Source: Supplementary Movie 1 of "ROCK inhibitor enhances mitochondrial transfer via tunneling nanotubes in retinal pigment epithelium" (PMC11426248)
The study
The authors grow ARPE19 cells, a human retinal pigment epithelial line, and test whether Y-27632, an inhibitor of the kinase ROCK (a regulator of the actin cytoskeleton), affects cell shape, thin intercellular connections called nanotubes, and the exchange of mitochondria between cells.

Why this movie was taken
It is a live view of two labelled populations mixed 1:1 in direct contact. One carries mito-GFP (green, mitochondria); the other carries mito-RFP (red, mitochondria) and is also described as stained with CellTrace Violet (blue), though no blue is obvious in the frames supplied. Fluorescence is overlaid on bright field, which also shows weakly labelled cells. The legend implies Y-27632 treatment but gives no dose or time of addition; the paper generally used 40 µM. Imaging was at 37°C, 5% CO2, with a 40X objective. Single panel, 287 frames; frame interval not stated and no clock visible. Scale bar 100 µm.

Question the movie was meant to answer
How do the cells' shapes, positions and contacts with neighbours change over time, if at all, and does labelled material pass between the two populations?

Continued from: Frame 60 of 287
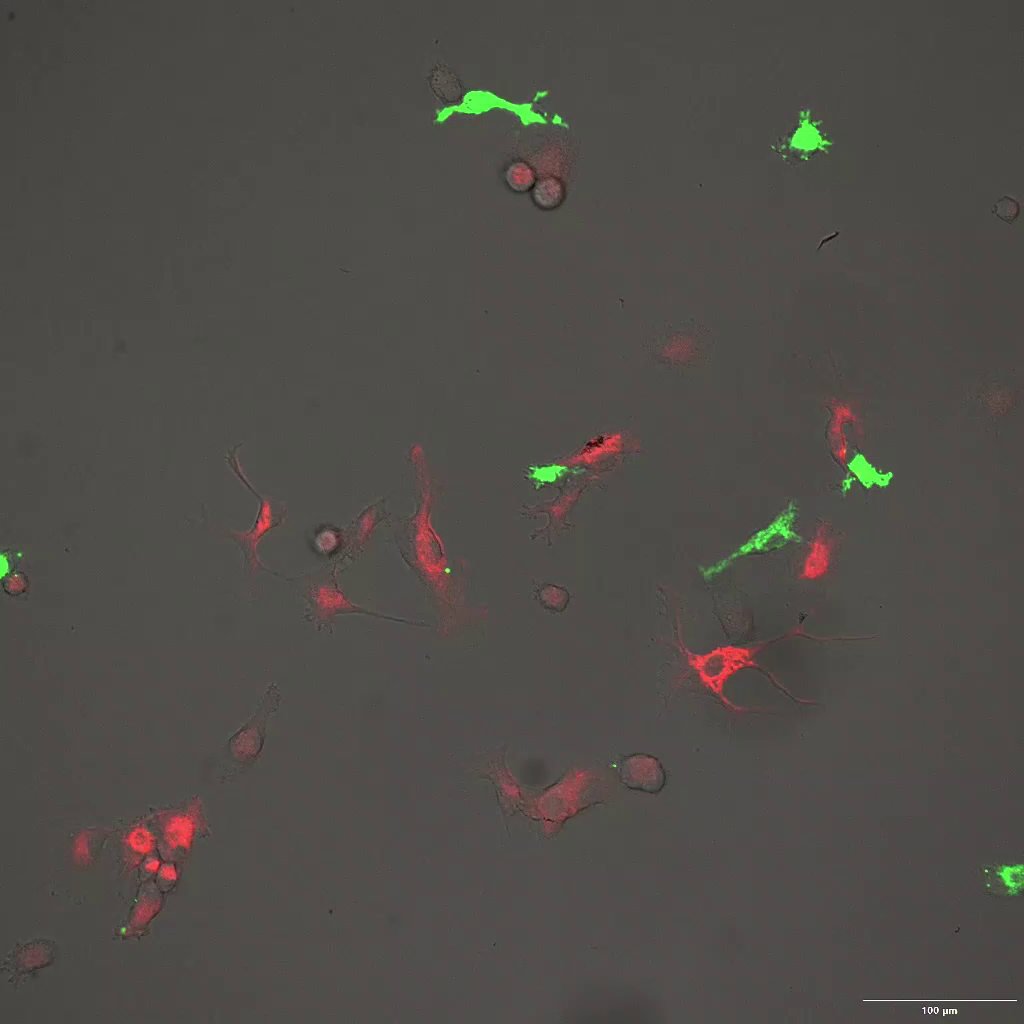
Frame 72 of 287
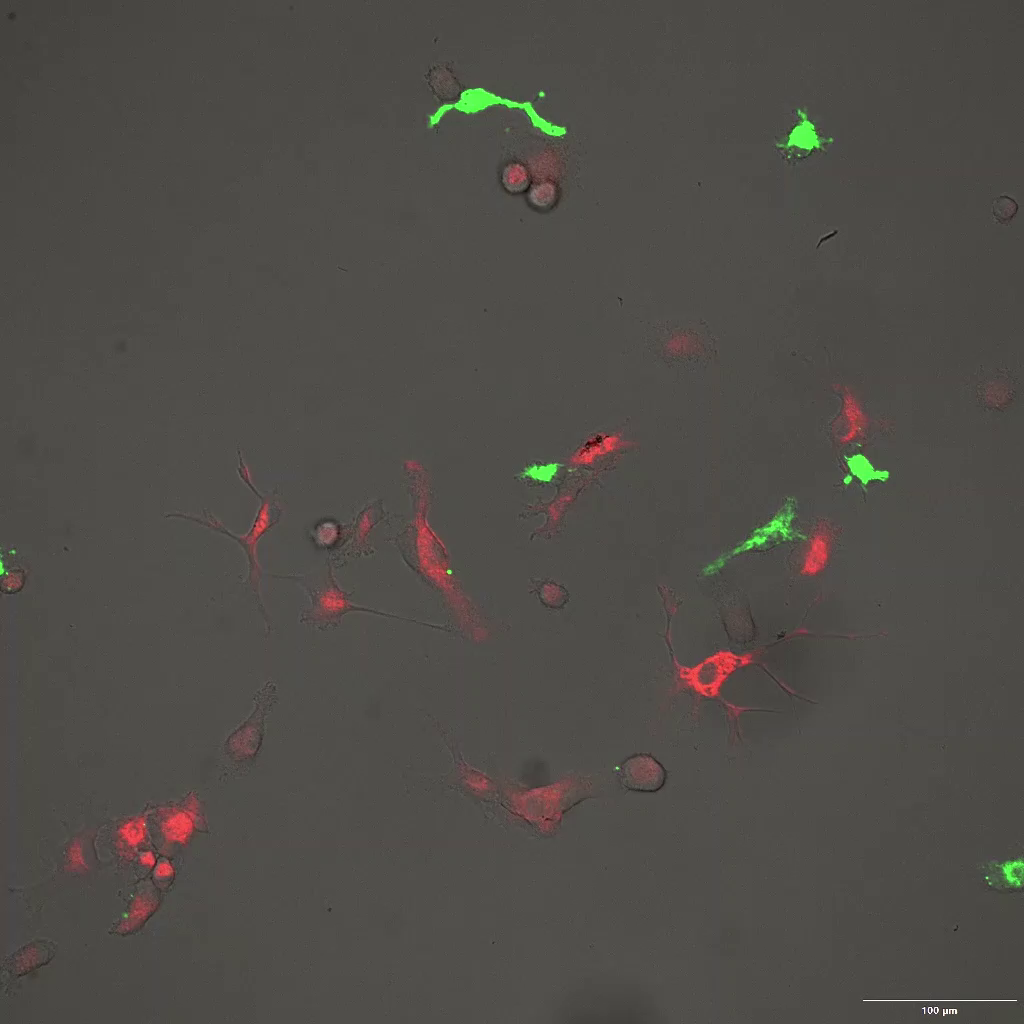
The ARPE19 cells are now redirecting a limited set of long arms, with growth at some ends balanced by withdrawal at others. In the left-central group, the established process still ties one mito-RFP cell to the tapering tail of the taller cell and grows straighter and thinner as that tail swings away, as a tether under stretch would. A second mito-RFP cell lengthens its lower arm while its thin side branch runs to the first cell's body, so three cells of the same label are now linked in a row. Cytoplasmic continuity is unproven for either link. The stellate cell keeps its arms and sprouts a short downward branch, probably through local actin assembly while weak contractility, from the drug or otherwise, lets existing arms persist.

The top mito-GFP cell's forked arm becomes smoother and stays against the mito-RFP trio. As its prongs go, two mito-GFP specks are left, one just beside the arm and a faint one over the trio's thin, spread margin; they are probably shed fragments. The overlapping mixed pair draws apart with no clear mito-GFP left in the mito-RFP cell, further favouring overlap; the central mito-GFP cell also loses much of its thread toward its partner.

On the lowest cell of the lower-left cluster, the captured mito-GFP dot is carried about 9 µm rearward from the tip, fitting the rearward flow of actin that moves attached particles. Surface transport and early engulfment would look alike, so uptake is not shown.

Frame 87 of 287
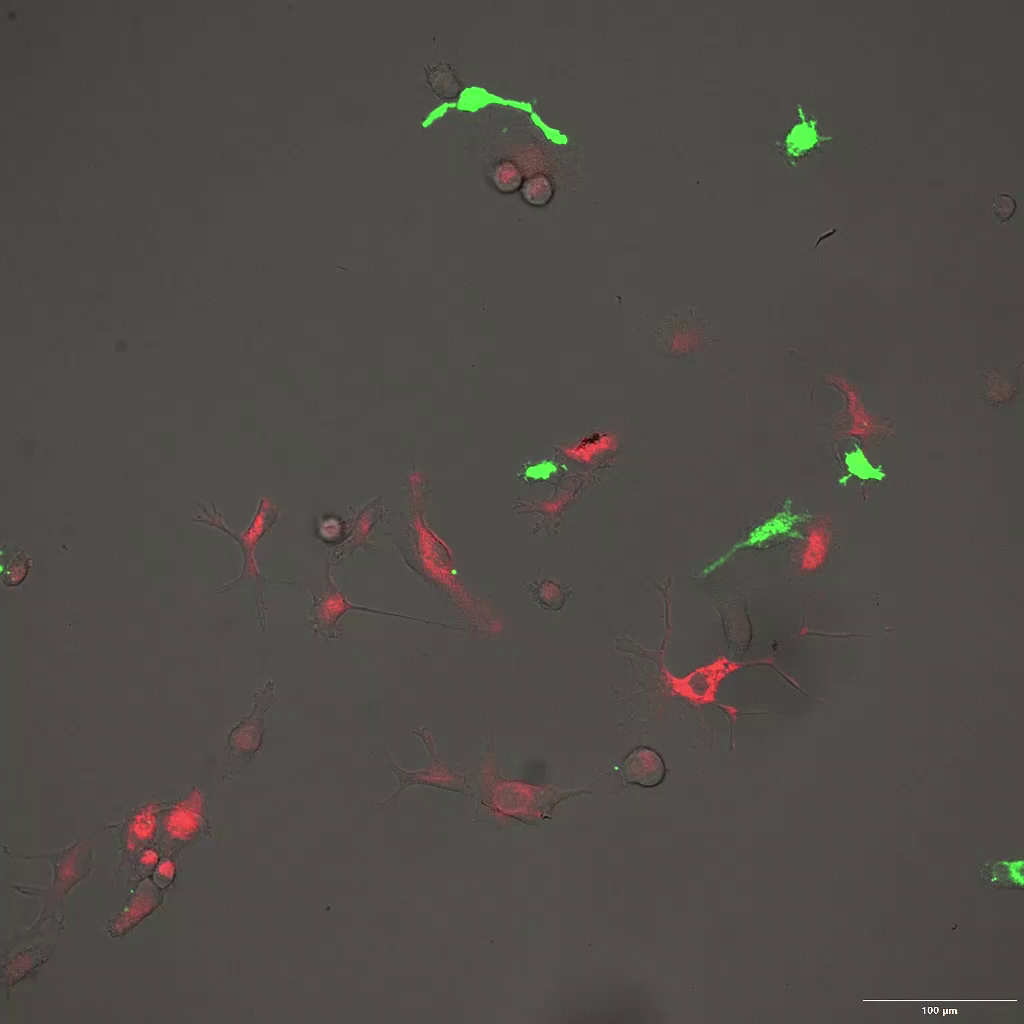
The ARPE19 cells return to branching, renewing contacts by protrusion from cells that had withdrawn. The flattened doublet cell extends a thin, pale process to its rounder partner's edge. The mito-GFP dot was already there, so this process did not deliver it. Contact is apparent, but neither cytoplasmic continuity nor suspension above the substrate, as in a nanotube, can be judged. Its smaller companion broadens into forked arms, and the cell that left the lower-left cluster spreads several fine processes, one running back to the cluster as a thread.

The stellate cell turns the actin-rich lobes on its left side into a wider fan of branches with little mito-RFP signal, tempering my view of steady consolidation. Actin-driven membrane probably leads again, before microtubules and mitochondria follow. In the left-central group, the side branch and the tether to the taller cell become thinner but both still reach their neighbours.

In the top mito-GFP cell, the signal narrows between swellings along both arms, probably as mitochondria bunch or the arms thin; the faint speck it left over the trio's margin persists. The captured mito-GFP dot lies farther back along its lower-left cell and is dimmer, from partial uptake, defocus or movement beneath the cell. The dot beside the tall cell persists without spreading, so exchange between living cells remains unshown.

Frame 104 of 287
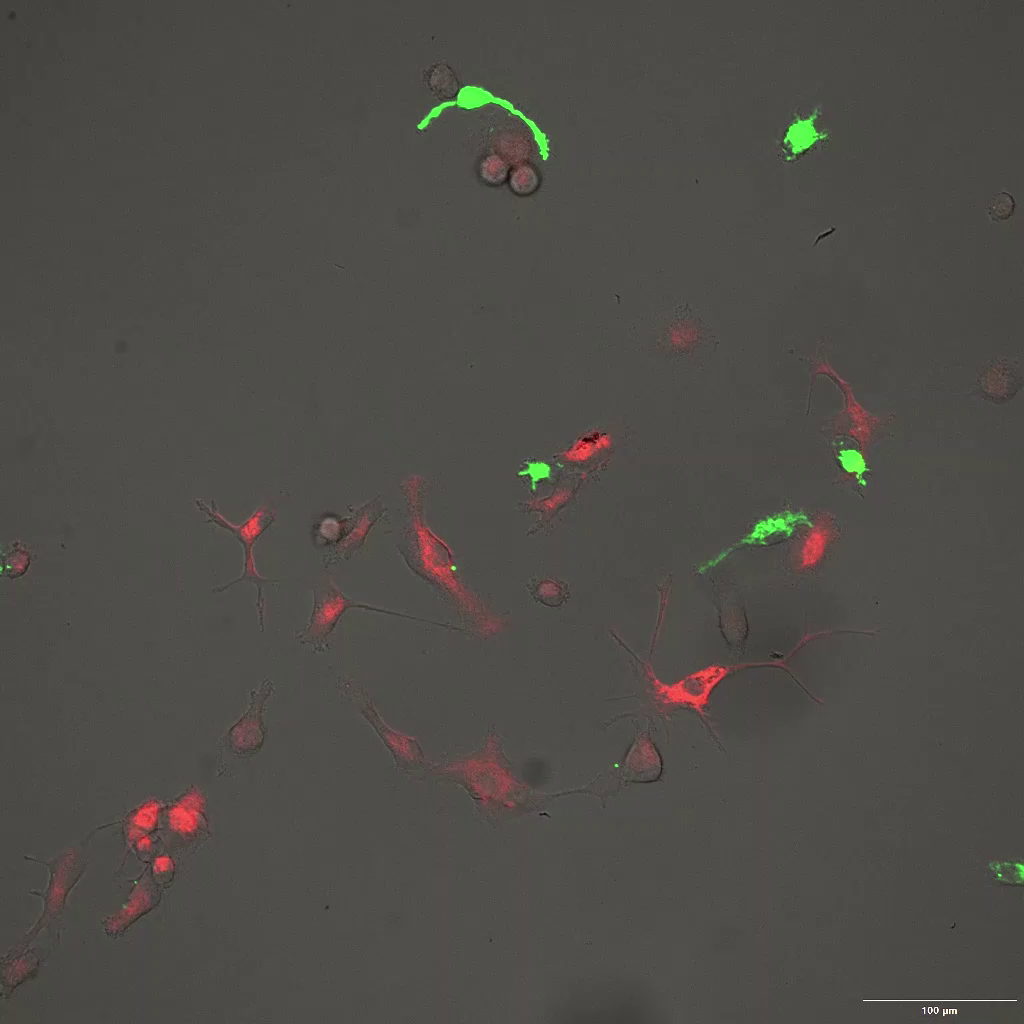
The ARPE19 cells convert provisional branches into committed arms, and late spreaders finally polarise. The stellate cell prunes its fan, and one straight arm there now carries clear mito-RFP signal. This supports membrane leading and mitochondria following, probably along microtubules. Its downward branch loses its mito-RFP swelling, so organelle entry is reversible.

The rounder doublet cell gradually becomes a teardrop pointing toward the stellate cell, probably as adhesion and protrusion overcome cortical tension, and in the F-actin view its tip meets the stellate cell's actin-rich margin, making a new contact. Both carry mito-RFP, so mitochondrial exchange across it would be invisible. Its doublet partner's process persists, and the doublet's small companion swaps forked arms for a tapered process about 60 µm long.

The top mito-GFP cell bends its arm as the mito-RFP trio shifts roughly 10 µm, keeping contact, which suggests adhesion between them. Its bunched mitochondria even out along both arms.

In the formerly overlapping pair, the mito-GFP cell compacts while its mito-RFP neighbour lengthens; faint mito-RFP at its far edge is probably overlap. Mito-GFP dots beside the tall cell and doublet do not spread, so transfer remains unshown.

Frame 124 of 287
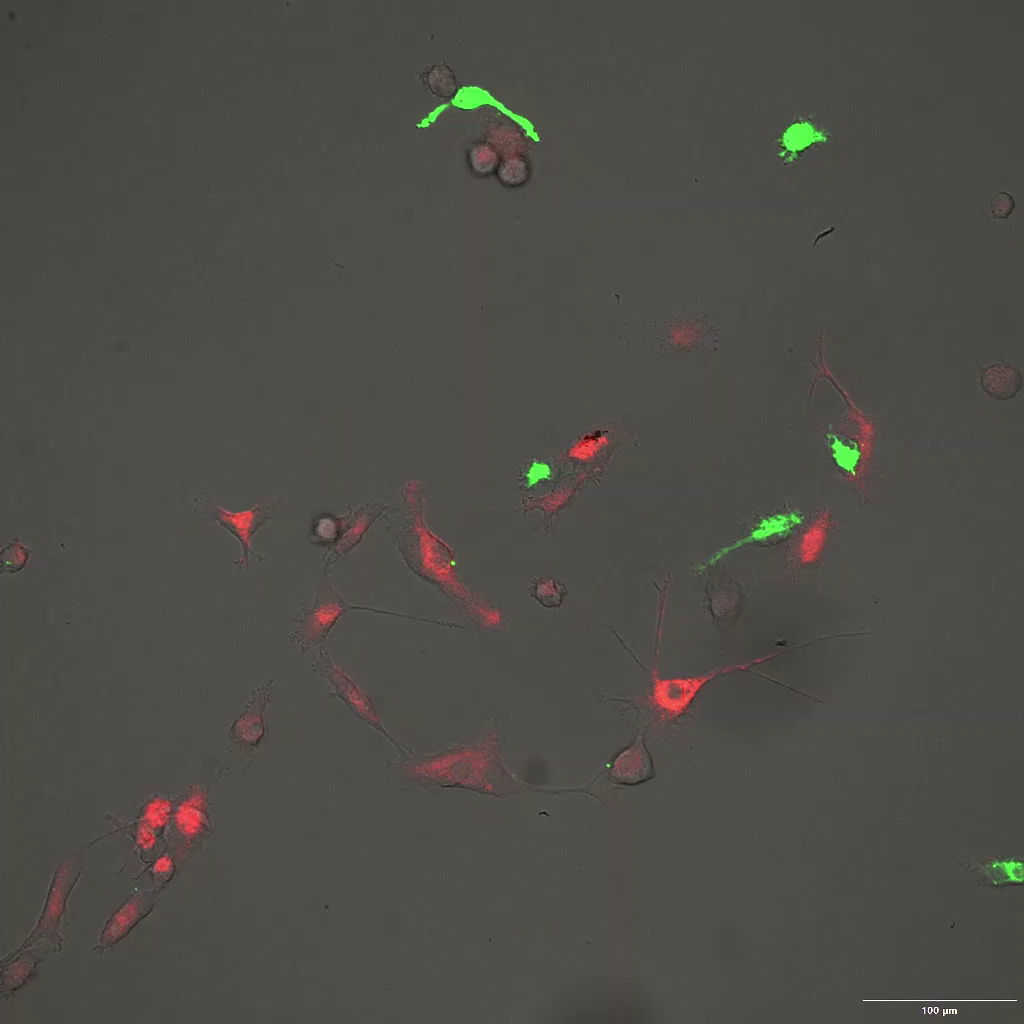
The ARPE19 cells are shifting from adding arms to shortening some and relocating their bodies. The stellate cell's mitochondria gather into a compact ring around the nucleus as its arms straighten and its downward branch disappears, probably because residual myosin II tension draws the body in against anchored tips. The left-central three-armed cell retracts into a triangle and gives up its side branch, so the "committed" arms I described can be reversed.

The flattened doublet cell moves roughly 20 µm away from its partner, drawing the process between them into a thinner thread. The mito-GFP dot instead follows the partner's edge, favouring attachment there. The doublet's companion migrates the other way on a long tail, and its front reaches the left-central group. In the lower left, the departed cell lengthens while a thin strand still joins it to the cluster. Pulling apart while attached can form such threads, but continuity is untested.

In the right-hand mixed pair, the mito-GFP cell moves alongside its mito-RFP neighbour, restoring overlap. The lower-left cell's captured mito-GFP dot fades almost completely, compatible with movement under or into the cell. Transfer between living cells remains unshown.

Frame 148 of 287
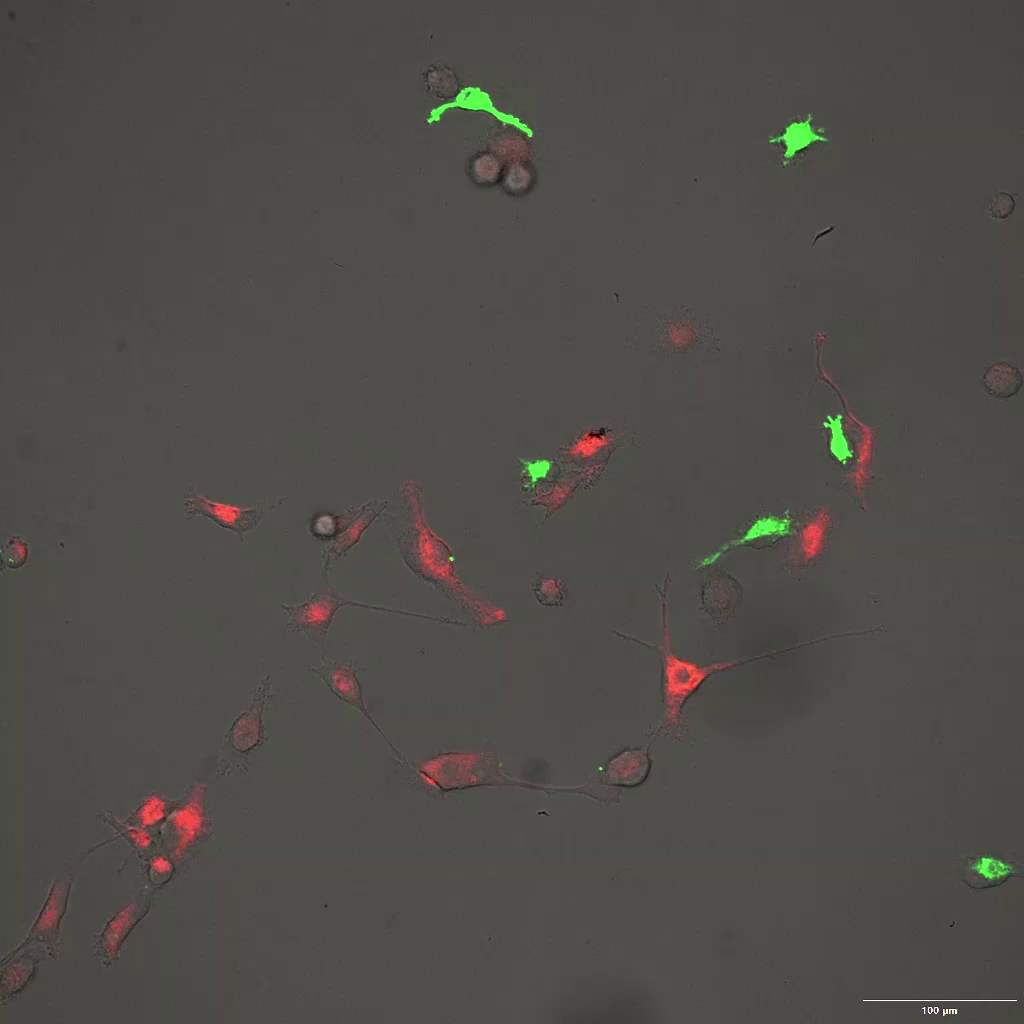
The ARPE19 cells are trading extra arms for directed movement. The stellate cell loses its lower right arm and a small left one, and most mito-RFP retreats from the long surviving one. Its body shifts roughly 12 µm upward while a mitochondria-bearing process lengthens below and, in the F-actin view, joins the rounder doublet cell's tip through an actin-rich strand. The fixed arms probably act as anchors while actomyosin pulls the body, so contractility is not abolished.

The flattened doublet cell thickens its process and spreads the end beside its partner, reversing the earlier thinning. That favours an adherent protrusion over a suspended nanotube. The companion's body shortens forward while its long tail stays attached. The left-central triangle becomes a spindle, and the departed lower-left cell keeps its thin, actin-containing thread to the cluster.

In the right-hand mixed pair, the mito-GFP cell elongates and slides off its neighbour, leaving no clear label behind, so overlap again explains the double signal. A faint mito-GFP speck now marks the flattened doublet cell's margin; debris is as likely as transfer.

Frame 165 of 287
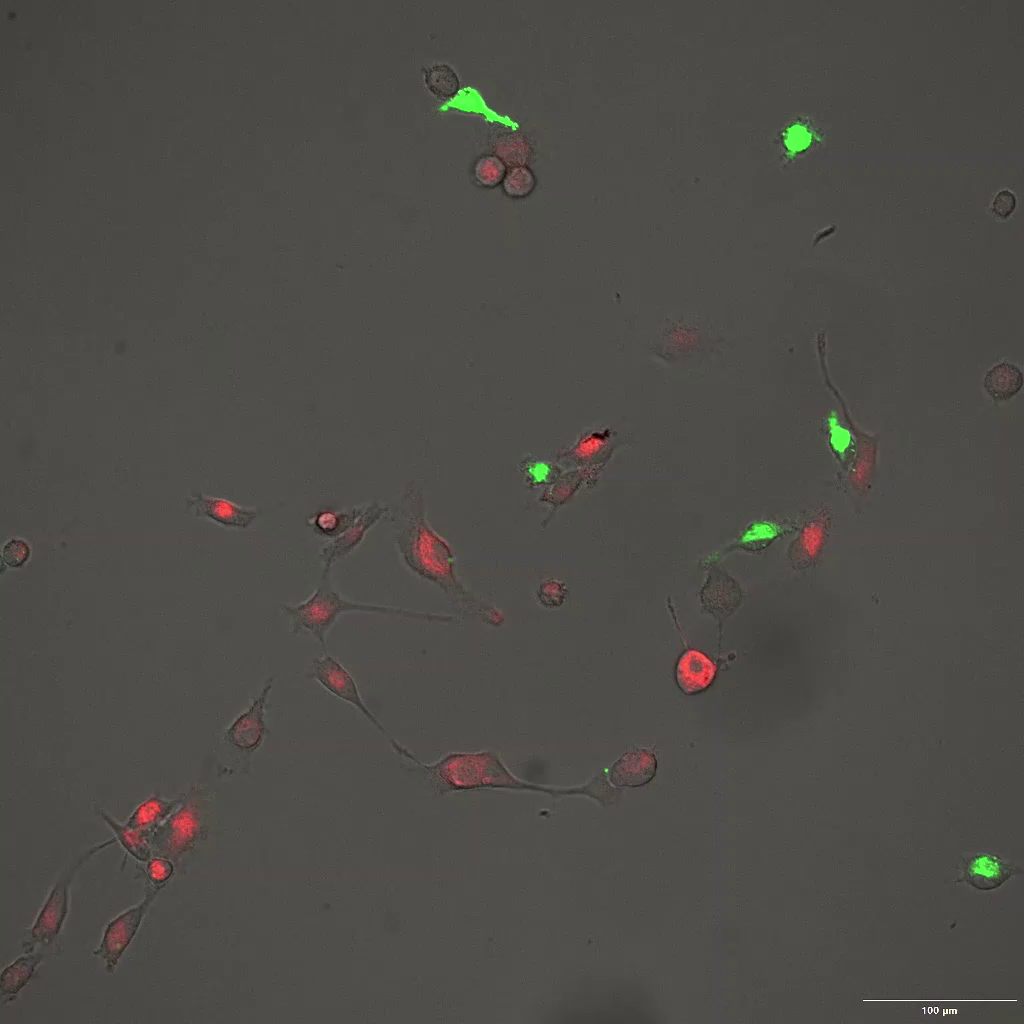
The stellate mito-RFP cell dismantles its shape and rounds up. Its left and lower arms go first, then the long right arm withdraws to a beaded remnant, leaving one thin upper arm. As the lower arm shortens, its link to the rounder doublet cell stretches into a thin strand and is lost, and that cell's tip shrinks back. Actomyosin tension and loosened adhesion probably pull the arms in, so the cell can still contract strongly. Preparation for mitosis, stress or early death are all possible.

A round mito-RFP cell lying on the left-central group does something different: around frames 161–162 it shrinks, its outline darkens, it puts out a small bud, and its F-actin and mito-RFP signals brighten sharply. Condensation with budding suggests early cell death, though rounding for division could start similarly.

The top mito-GFP cell shortens both arms, and the isolated one loses most of its spikes. The pale cell's thin process to the rounded mito-RFP cell is now clear in bright field; the F-actin view shows it was there before the rounding, so it survived it. A focus change sharpens cell edges and probably contributes to the dimmer mitochondria elsewhere.

The flattened doublet cell's foot remains spread beside its partner. The mito-GFP dot stays between them and the fainter speck is out of sight, so transfer remains unshown.

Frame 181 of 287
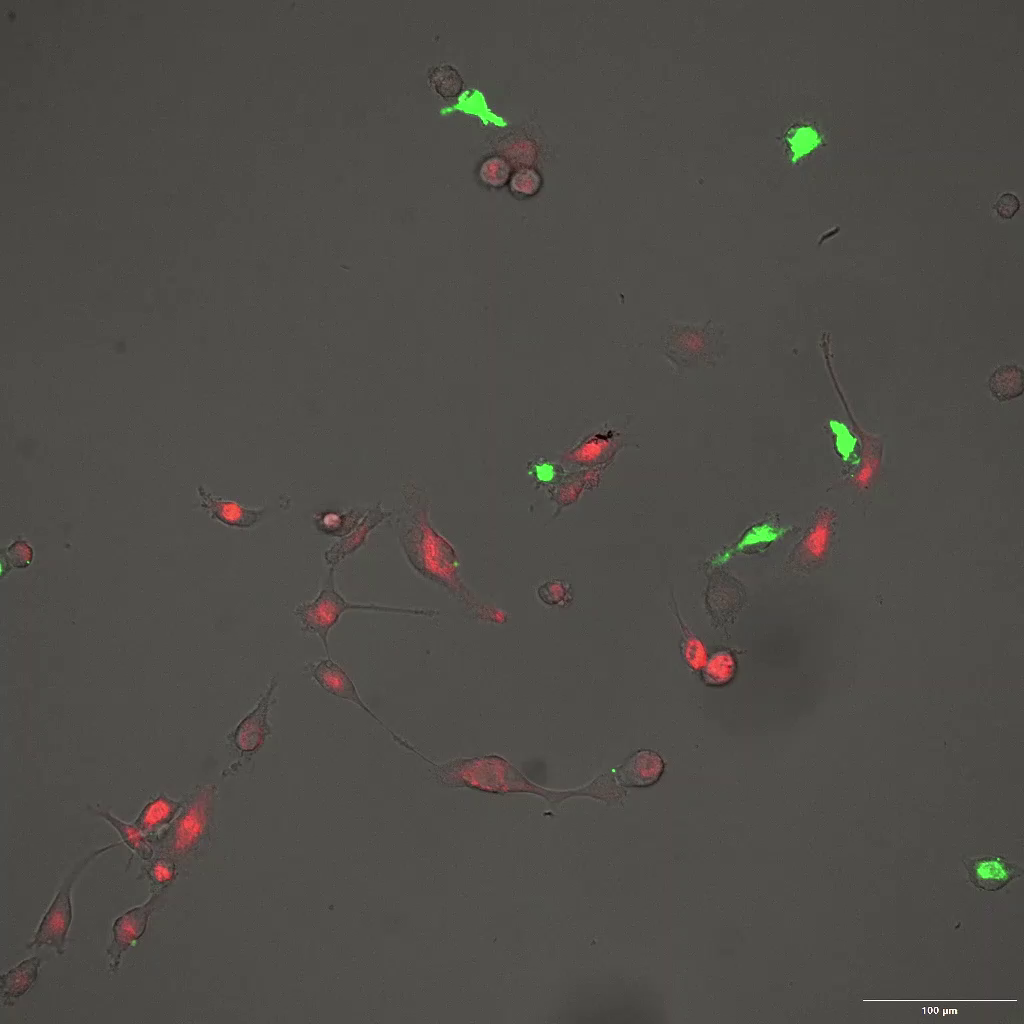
The stellate mito-RFP cell divides, so its rounding was preparation for mitosis rather than stress or early death. It stays round with mitochondria surrounding a dark centre, probably the chromosome and spindle region. A furrow then forms within about two frames (172–174), F-actin concentrates in a bright band between the halves, and two abutting daughters appear, both carrying mito-RFP. Cytokinesis normally uses RhoA-driven actomyosin, partly through ROCK, so any inhibition here leaves enough contractility to cleave this cell; final abscission cannot be judged. Both daughters inherit mitochondria, so sister cells sharing a label are not evidence of nanotube exchange. The upper daughter already elongates along the surviving arm, which probably kept an adhesive anchor through mitosis, while its sister stays rounder. The pale cell's thin process stays attached throughout.

The left-central cell's long process now ends freely, its contact with the tall cell's tail lost. The top mito-GFP cell withdraws its lower arm by about 10 µm, leaving a gap from the mito-RFP trio's bodies and no clear label behind.

On the lowest cell of the lower-left cluster, the captured mito-GFP dot emerges from its dim phase at about frame 175 and stands bright on the opposite edge. A compact particle that survives this long without dispersing is more like surface cargo, or an intact vesicle, than mitochondria joining the cell's network. The doublet's dot still does not spread.

